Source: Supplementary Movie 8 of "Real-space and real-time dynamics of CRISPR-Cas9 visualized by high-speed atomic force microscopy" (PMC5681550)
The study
The authors use high-speed atomic force microscopy (HS-AFM) to film purified, unlabelled Streptococcus pyogenes Cas9, guide RNA and DNA in buffer at room temperature. There are no cells.

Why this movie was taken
It is part of the work on how Cas9–RNA searches DNA. A 600-bp double-stranded DNA with one 20-nt target site and a TGG PAM is loosely held on a mica-supported lipid bilayer, in buffer with 2 mM MgCl2. Left panel: DNA alone. Right panel: DNA with pre-assembled wild-type Cas9–RNA, added during observation (about 80 nM final). The image is surface height, with brighter meaning higher; there is no fluorescence. White arrows are the authors' marks for Cas9–RNA. Title cards come first. Each panel is 200 × 200 nm, 80 × 80 pixels, 0.15 s per frame, played at real speed. Each image is scanned line by line, about 1.9 ms per line. No running clock is visible in the frames supplied.

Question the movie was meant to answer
How does Cas9–RNA interact with the DNA over time, compared with DNA alone?

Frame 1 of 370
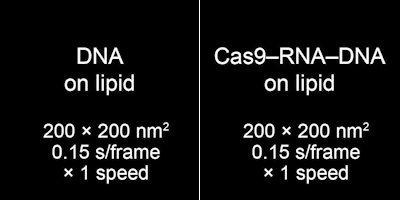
Cas9 is an RNA-guided nuclease: its guide RNA carries the 20-nt sequence to be matched, while the protein recognises a short NGG motif, the PAM, beside the target. From other work, Cas9–RNA finds DNA mainly by collision from solution, with short local sliding. It lets go quickly where there is no PAM or no match. At a true target it melts the duplex from the PAM side, pairs the guide with one strand to form an R-loop, and, with Mg²⁺, cuts both strands.

Here the 600-bp DNA, about 200 nm if fully stretched, offers one target but, by chance, probably dozens of other PAMs. The bilayer holds it loosely, so it should be able to bend and drift while Cas9–RNA, roughly 10 nm across and taller than the duplex, binds and leaves. The DNA-only panel shows how the DNA moves by itself, so that Cas9's contribution can be separated. At 0.15 s per image, visits lasting only milliseconds could be missed or caught on just a few scan lines.

No molecules are visible yet; this frame only names the two conditions, DNA and Cas9–RNA–DNA on lipid, so binding, searching and cleavage all remain to be seen.

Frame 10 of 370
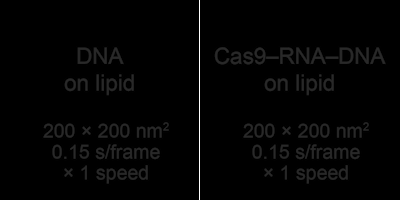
Neither the DNA nor Cas9–RNA has been imaged yet: only the title card is fading, so this interval says nothing about binding, search or cleavage. The dimming is an editing transition, not a loss of molecular height or a molecule leaving the surface. The state of the DNA, and whether Cas9–RNA is already on it when the recording opens, are still unknown.

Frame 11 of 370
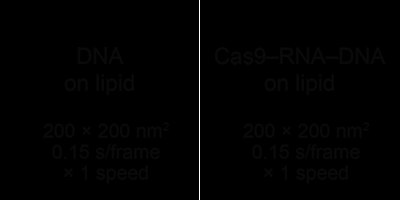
Cas9–RNA and the DNA are still out of view: the title card has faded almost to nothing and no surface height has been recorded, so this interval adds no evidence about binding, search or cleavage. When imaging begins, the DNA-only panel should first show how far the duplex bends and drifts on the bilayer by itself. Against that baseline, a bound Cas9–RNA should stand out as a compact, taller particle on the DNA strand. How long such a particle stays at one place would then help separate brief sampling of the DNA from stable, target-like binding.

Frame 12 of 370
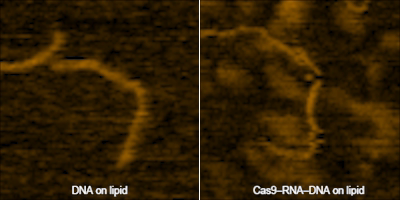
The DNA is now visible, held on the bilayer as smooth, gently curved duplex, as expected for a stiff polymer. In the DNA-only panel, the main strand runs for roughly 175 nm, close to one full 600-bp molecule, and a second strand enters from the side.

In the Cas9–RNA panel, the DNA bends more sharply and breaks up in two places: a gap only a few scan lines tall with a small spot beside it, and a jagged stretch further along. The jagged stretch is probably loosely held DNA swinging while it is scanned, over about 20 ms. The gap could be a similar jump or a passing contact, but it is not evidence of cleavage. The spot is no taller than the duplex, so no Cas9–RNA is clearly bound yet. The visible path, roughly 220–260 nm, may include more than one molecule.

Low, diffuse patches around this DNA are absent from the control; they could be mobile Cas9–RNA or uneven lipid.

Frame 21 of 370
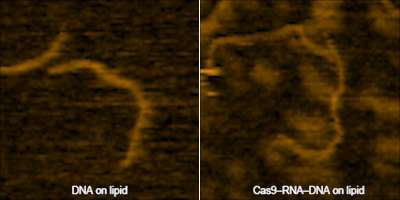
The DNA in the Cas9–RNA panel is loosely held and constantly rebending, while the DNA-only molecules barely change shape. Its lower arm loops and unloops, and the break near its middle closes, reappears nearby, then closes again. The earlier gap was therefore duplex moving between scan lines, not a cut.

It is probably two molecules: a jagged spur appears twice where the upper strand meets the descending one. Measured from the spur, the descending strand is about 175 nm, near one 600-bp length, while the whole path exceeds 300 nm.

The low patches keep their arrangement and shift with the field by about 25 nm, so they are better explained by uneven lipid than by mobile Cas9–RNA, as I allowed earlier.

Where that shift reveals more DNA, brief streaks taller than the duplex appear near its visible end. They could be Cas9–RNA touching it for milliseconds, or a swinging DNA end. No stable complex is visible, and the greater motion could reflect weaker attachment rather than Cas9.

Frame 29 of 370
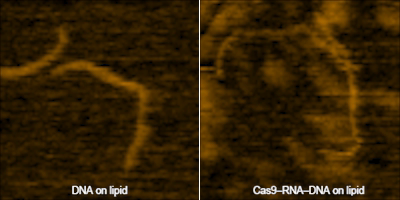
The DNA beside Cas9–RNA keeps flexing within a few tenths of a second. Its descending strand straightens, breaks into offset fragments and rejoins, while the lower arm fades to about half its visible length. Its free end probably swings too fast or lifts too far for the tip to trace, and a blurred end is not evidence of a cut. The DNA-only molecules keep their curves, although two ends briefly meet and part.

Near the left end of the upper strand, streaks much taller than the duplex recur in most images but keep moving, once about 25 nm beyond the visible DNA. That height now favours mobile Cas9–RNA over a bare swinging end, with each pass lasting only a few scan lines (several milliseconds). A small spot inside the lower loop also appears for one image, possibly another brief visit.

The descending strand briefly continues past the junction as a separate line beside the upper strand, supporting two molecules. No particle stays put on the DNA, as stable target binding would require.

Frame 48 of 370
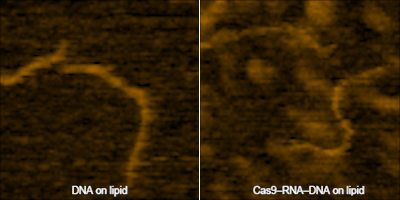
Cas9–RNA touches the DNA at its lower bend, and in the next image the two DNA molecules have come apart. The authors' arrow marks a streak far taller than duplex, about 17 nm wide and only a scan line or two deep, where the descending strand turns into its lower arm. The descending duplex then leaves the upper strand, its freed end swings outward, and it settles into an S-shape that keeps rebending.

Overlapping molecules separating explains this better than cleavage. The parting point is about 55 nm from the contact and carries no compact particle, although Cas9 normally stays bound to DNA it has cut [PMC5027287]. The freed duplex traces about 180–190 nm, close to one whole 600-bp molecule, and the upper strand at least 140 nm more before leaving the view. The doubled line seen there earlier was probably their overlap. The contact may have nudged them apart or only coincided with thermal motion; one event cannot tell.

Very tall streaks also flash near the upper strand's left end. They stop several images before a field drift of about 20 nm takes that end out of view. Lower streaks at the bend a few images later could be Cas9–RNA or tip-disturbed DNA.

The DNA-only molecules flex slightly and keep their overall paths.

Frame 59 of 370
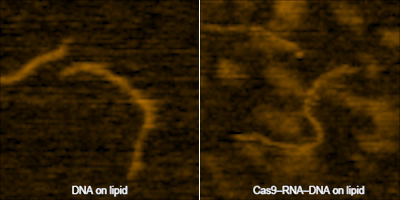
The freed DNA beside Cas9–RNA is still one intact, flexible molecule. Its lower arm nearly disappears and its upper end breaks into offset pieces, yet both become traceable again within a few images. By the end both tips lie inside the view, with about 190 nm of duplex between them, close to a full 600 bp. That strengthens the case that two overlapping molecules separated, and argues against a cut there.

Most of its final displacement is not travel along the bilayer: the upper strand and the lipid patches shift with it by about 30 nm. The upper strand's free end also bends and straightens, but does not rejoin the other DNA.

A tiny spot appears at that end in the last image. It is little taller than duplex, so a Cas9–RNA contact is possible but a mobile DNA tip is as likely. No lasting complex is seen, though visits of milliseconds could be missed.

In the control, the neighbouring ends move apart slightly while both strands keep their general course.

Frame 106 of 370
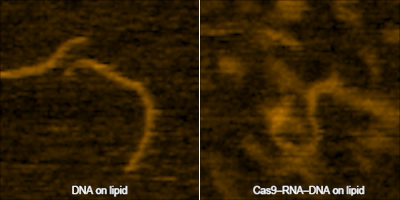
The freed DNA beside Cas9–RNA is still one flexible molecule, and it now folds from an open S into a U. Its lower arm swings up by roughly 70–80 nm, leaving two near-parallel arms about 35 nm apart. With no compact particle at the turn, thermal bending on the loose support is enough to explain it.

A short streak crosses the descending strand for only a few scan lines. The strand then looks offset and later gapped near the same place, but finally becomes continuous again, so it was not cut there. The streak could be a millisecond Cas9–RNA visit or duplex dragged by the tip. The control also gives a brief streak at a DNA end without Cas9, so I would trust single-line streaks less as evidence of binding than my earlier notes did.

By the end, the swung arm merges into a broad, slightly taller area over a lipid patch. Coiled, moving DNA is likelier there than bound Cas9–RNA, which should look more compact. The control strands only shift gently, their neighbouring ends meeting and parting.

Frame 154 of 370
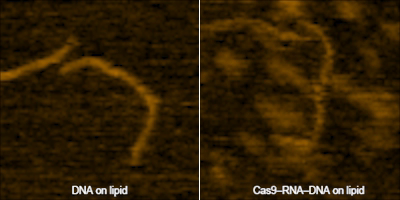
Cas9–RNA visits the DNA briefly in two images and leaves both times without forming a stable complex. The authors' arrow first marks a streak far taller than duplex, about 15–20 nm wide, roughly 10 nm beyond the upper strand's free end. About 2.4 s later two arrows mark two still taller streaks in one image. One lies between the neighbouring ends of the two molecules, the other about 60 nm away on the freed DNA's descending arm. The tip reached them about 45 ms apart, so two complexes, or one that moved between them, would look the same. Each streak spans only a scan line or two, about 2–4 ms, which fits collision from solution without target recognition. My last note was too cautious about single-line streaks as a class: the control's are much lower, so height helps identify Cas9–RNA.

Between the visits the freed DNA opens from its U. Its upper arm reaches upward while the lower arm flattens and fades, and a gap appears mid-strand, then closes. One image after the double contact no tall particle remains and the descending arm is continuous, so it was not cut there. By the end its arm nearly meets the upper strand's tip. Similar bending preceded the visits, so thermal motion suffices. The control strands only flex, their neighbouring ends touching and parting.

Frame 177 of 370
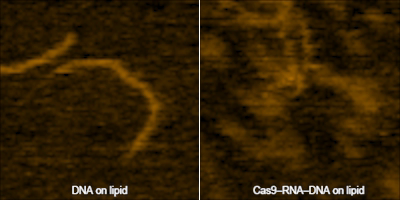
Cas9–RNA makes two brief contacts with the freed DNA. A tall streak appears where its lower arm turns, then a much taller one, about 20 nm wide, on its mid-strand, roughly 35 nm away. Each spans only a scan line or two, so the tip met protein there for milliseconds. One complex sliding or hopping, or two separate arrivals, would look the same. Neither contact persists, which fits sampling rather than stable target recognition.

Before these visits the DNA's upper end swung against the other strand's tip until they looked continuous, while its lower arm curled into a hook. Afterwards the lower stretch is no longer traceable, and a second line runs beside the shortened strand, probably duplex folding back on itself over a lipid patch. Drift of roughly 20 nm explains only part of this. Without a separate fragment or a retained particle I would not call it a cut, but this image alone cannot exclude one. The control strands only flex.

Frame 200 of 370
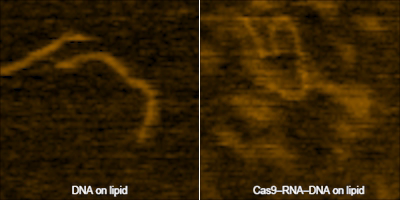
The freed DNA has curled back on itself and closes into a narrow oval loop beside the mobile tip of the other molecule. The loop measures roughly 30 by 60 nm and, with its short tail, traces about 160–175 nm. That is most of a 600-bp molecule, so the stretch I could not follow in my last note was folded rather than cut away.

Duplex DNA has a persistence length near 50 nm, so a turn this size is within reach of thermal bending. A protein bridge is not needed: the small spot that appears where the arms meet is only modestly taller than duplex, as overlapping strands would be. Streaks below the loop early on could be a passing Cas9–RNA or dragged DNA.

By the end the loop has opened, and the upper strand's tip appears to lie against its shorter arm. No compact Cas9–RNA stays on either molecule. The control strands only flex, their neighbouring ends drawing slightly apart.

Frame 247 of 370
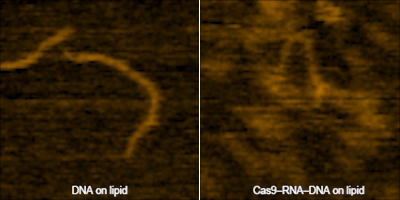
Cas9–RNA contacts the looped DNA in a short burst, and the loop survives it. The freed DNA reopens into a larger, nearly closed oval after a brief twist at its base, and two modest streaks first cross its side and its base. Then, in three alternate images within about 0.6 s, the authors' arrows mark much taller signals. Two offset streaks appear beside the oval's long side, then one across the oval about 40 nm away, then two together on opposite sides about 55 nm apart. Each is only a scan line or two deep, and the images between show the oval without tall particles. One complex hopping across the folded DNA or several arrivals would both fit. A fold that brings distant sequences close would shorten such hops, but this is a guess.

One image after the last contact the oval is complete again, about 40 by 75–80 nm with a perimeter near 190 nm. That is close to a whole 600-bp molecule, so it argues against a cut, unless the other strand's tip forms part of the ring. Late on, the base becomes indistinct and a compact knot sits at its corner. It is much lower than the marked streaks and borders a lipid patch, so folded or crossing duplex is at least as likely as Cas9–RNA. The control strands bend smoothly without looping.

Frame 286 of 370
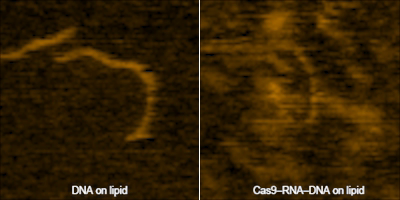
Cas9–RNA contacts the unfolding DNA in two consecutive images, then appears beside another strand. The authors' arrow first marks a streak taller than duplex at the top of one arm; 0.15 s later it marks a taller one about 20 nm away, between the two arms. Each is only a scan line or two deep. DNA above the first contact is untraceable in that image, but the arm later runs through the same place, so this was probably sampling without cutting. One complex moving between the arms or two arrivals would look alike. About 0.75 s after the second, a very tall arrowed streak flashes at the edge of the view, roughly 40 nm beyond the curve, near where a further DNA strand enters the field. It is therefore a separate encounter, or the same complex after a hop through solution.

Before these visits the oval opened into a U and then a broad curve that looks continuous with the upper strand, before closing again. That path exceeds 200 nm, so two molecules probably meet end to end or overlap. A wider streak below the hook could be another passing complex or dragged duplex.

The knot from my last note has dispersed, making stable Cas9–RNA binding there less likely. Now only about 75 nm of the arm is clear, and the rest blurs over lipid. The longer control strand also bends more sharply, without Cas9.

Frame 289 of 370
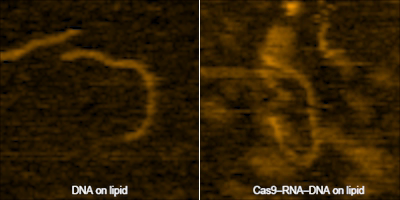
Cas9–RNA samples the DNA again, and the duplex comes through apparently intact. The authors' arrow marks a very tall streak about 20 nm wide on the descending arm, only a scan line or two deep, and a lower streak appears about 40 nm away at the bend. The second could be another contact or tip-dragged DNA. The marked image is probably shown twice, so its persistence should not be read as a longer stay.

In the next new image no tall particle remains, and the arm can be followed past the contact point into a U. A thin dark notch there extends into the background, so it is better explained by scanning than by cleavage. Roughly 170–190 nm is traceable, but the upper strand merges at the top, so some may belong to it. The lost length in my last note was therefore at least partly blur.

A compact, taller spot near the view's edge persists, but is not clearly on DNA and could be lipid or protein. The control strands barely move.

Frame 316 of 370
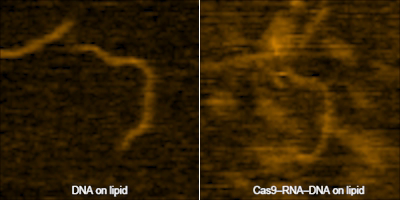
Cas9–RNA visits the DNA's lower hook, then appears later near the upper strand, and the two DNA molecules prove to be separate. The authors' arrow marks a streak taller than duplex, a scan line or two deep, where the hook had just been traced. In that image the hook is lost, the descending duplex breaks into offset pieces, and the upper strand's tip splits away beside it. A few images later the hook is traced again, so it was not cut. The arm then bends into a sharp corner that later rounds off. No tall particle sits at the corner, so thermal bending or local contact with the lipid is likelier than a Cas9-held bend.

About 1.7 s after the marked visit, a similar but unmarked streak appears just below the upper strand, about 17 nm wide. It is probably Cas9–RNA passing through or touching a mobile end. A weaker streak then lies at the arm's upper tip, and could be a second contact or the tip itself moving.

The upper strand finally passes above that tip with a clear gap between them. This supports two overlapping molecules separating rather than a cut, although the arm fades over lipid. A further DNA strand reaches into the field and keeps swinging, with no tall particle on it. The control strands only flex.

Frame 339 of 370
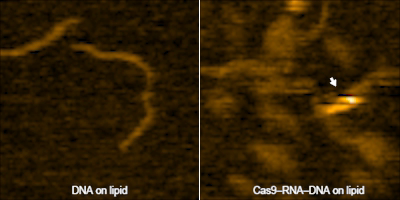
Cas9–RNA makes its most substantial contacts with the DNA so far, and the duplex is rearranged within one image. In the first marked image, very tall signal about 27 nm wide sits at the arm's lower hook, a tall line runs from it to the view's edge, and another tall spot lies outside the upper corner. The descending arm, clear one image earlier, is gone. By the next image these are lost, and two very tall, offset streaks lie about 50 nm from the hook contact, covering six or seven scan lines (roughly 12 ms), against one or two lines in most earlier visits. Several complexes, one complex moving along or with the DNA, or DNA dragged with its passenger by the tip could all produce this.

Before the visit the arm looked joined to the upper strand, broke at their corner, then became continuous again, so my last note saw only a temporary separation. The long path still fits two overlapping molecules.

Now the arm and its lower hook are untraceable, while a strand runs from the contact to the view's far edge. It could be the swung arm or another DNA. Cleavage cannot be excluded, but no separate fragment is resolved. The control strands only flex.

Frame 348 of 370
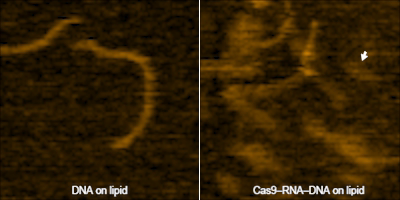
Cas9–RNA stays near the DNA longer than in its earlier visits, but keeps moving. A tall particle remains at the last contact point for one more image. Very tall streaks then appear about 30 nm away, at the foot of a jagged strand, followed by two at once roughly 25 nm apart and a weaker pair further out. No tall particle remains in the current image, where the authors' arrow points only to a low patch. One complex sliding or hopping with the swinging DNA could explain this, as could several arrivals; either way, counting the hook contact in my last note, activity spans about 0.75 s without a blank image. My earlier notes read one- or two-line streaks too firmly as millisecond visits, since they may also be glimpses of one mobile complex.

The strand that reached the view's edge retracts and reappears pointing upward, probably as the swung arm. It now joins a sharply bent path of roughly 190 nm, partly over lipid, which favours intact 600-bp DNA. The slightly raised bend could be crossing duplex. A field drift of about 36 nm explains the final sideways shift. The control strands only flex.

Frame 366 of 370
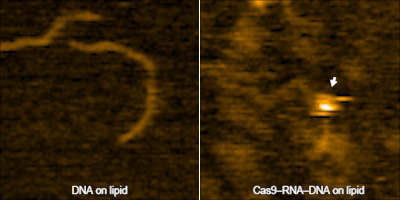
Cas9–RNA keeps contacting the bent DNA in almost every image, and the current one gives its best-resolved particle yet. Over these ten images, about 1.4 s, tall signal alternates between two regions roughly 25–30 nm apart. One is the raised bend, where it returns first and shifts by up to about 30 nm, so I dismissed that bend too readily as crossing duplex. The other is the descending arm, where it appears next; one image then shows both regions occupied, the taller spot on the arm. A marked streak follows slightly further out, and broad signal returns at the bend. Sliding, hopping or two complexes would all fit, though two signals in one scan favour two complexes or a very fast move.

One image shows almost no tall signal on this DNA. The duplex instead traces a sharp corner and a descending arm, which argues against a cut at the earlier contacts. After weak signal at the bend, the particle reappears on the arm within about 5 nm of two earlier contacts, covering about eight scan lines (15 ms), with duplex leading toward it. This could be repeated sampling of one region or a complex briefly missed, and cannot establish target binding or cleavage. The upward arm is no longer traceable. The control strands only flex.

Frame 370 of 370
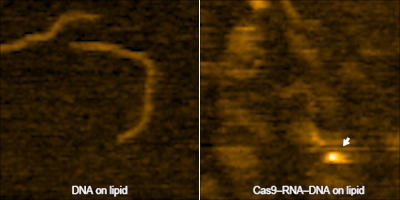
Cas9–RNA is still moving as the movie ends and does not settle at the site I suggested it might be resampling. In three distinct images, tall particle signal shifts about 20 nm sideways and splits into paired streaks, then disappears there and reappears roughly 55 nm away as a compact spot about five scan lines (10 ms) deep. Nearby lipid patches barely move, so drift is not the cause. The new spot lies where a descending stretch of duplex had just been traced, so sliding or hopping along the DNA, DNA swinging with its passenger, or a fresh arrival would all fit.

A faint duplex still runs from the old corner to a bend nearby, but is too broken to judge its length or exclude a cut.

The control strands only flex, with no comparable tall particles. Overall, the movie supports repeated, mobile contacts of Cas9–RNA with DNA, with no stable target complex or resolved cleavage product. The DNA's greater bending cannot be credited to Cas9 alone, because looser attachment could also cause it.

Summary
Cas9–RNA searches DNA mainly by colliding with it from solution, testing PAM sites and usually letting go [PMC8266852]. From other work, sampling contacts last about 0.1 s or less, while target complexes last minutes [PMC5027287]. Here bilayer-held DNA provides a moving substrate. Each height image fills one or two movie frames; frames 12–370 hold 201 images, about 30 s.

Control DNA only flexed. Beside Cas9–RNA, two DNA molecules separated at frame 37, one image after a marked contact about 55 nm away. The freed one folded into a U (98–106), closed into a loop (180–250), reopened (254–289), and repeatedly seemed to join and leave its neighbour.

Tall signals flickered near a DNA end at 21–36. The authors then mark brief contacts at 36, 114, 143 (two), 173, 221 (two), 225, 229 (two), 273, 275, 284, 287 and 291, mostly a scan line or two deep. From 337 contacts became larger and nearly continuous for the last 2.7 s, but kept moving, ending in a compact particle about 55 nm from the previous contact (370).

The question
The movie answers this largely. Cas9–RNA contacts the DNA repeatedly, briefly and at different places (36–291), then in a dense, mobile run (337–370). DNA alone never shows comparable tall signal. Contacts tens of nanometres apart, with empty images between them, fit a search through solution, the authors' reading. Two signals in one scan (143, 229, 357) need two complexes or fast hops.

It does not exclude sliding, because particles can move between scan lines. Duplex was followed past several contact sites afterwards (145, 230, 289, 296, 362), and no cleavage product was resolved, but blurred DNA in 337–370 leaves cutting unexcluded. One field per condition cannot tie the extra DNA bending to Cas9.

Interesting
1. Contacts cluster late. Marks appear in 12 of the first 182 images but 16 of the last 19. After drift correction, contacts at 339–341 and at 355, 357 and 366 lie within about 15 nm. One complex may rebind the same region, or several may have arrived as Cas9–RNA accumulated. Confidence is high for clustering, low for cause. Test with labelled single complexes and a concentration series.

2. No stable target complex formed, although these DNAs should carry a target. The support allows one: in the authors' companion recording on lipid, a compact particle stays on one DNA for about 14 s. The target may have been out of view or not yet found. I am fairly sure of the absence, not the reason. Compare target-free, end-marked and catalytically dead conditions. Tall streaks also occur in their recording with Cas9 lacking guide RNA, so height shows protein, not guide-dependent reading.

3. DNA beside Cas9–RNA looped and rearranged far more, often with no particle at the bend, but two large changes (37, 337) came with or just after tall contacts. Looser attachment, unseen contacts or tip drag could explain this. I am confident of the difference, not of Cas9's role. Film the same DNA before and after adding Cas9–RNA, with buffer-only and non-binding protein controls, across many fields.

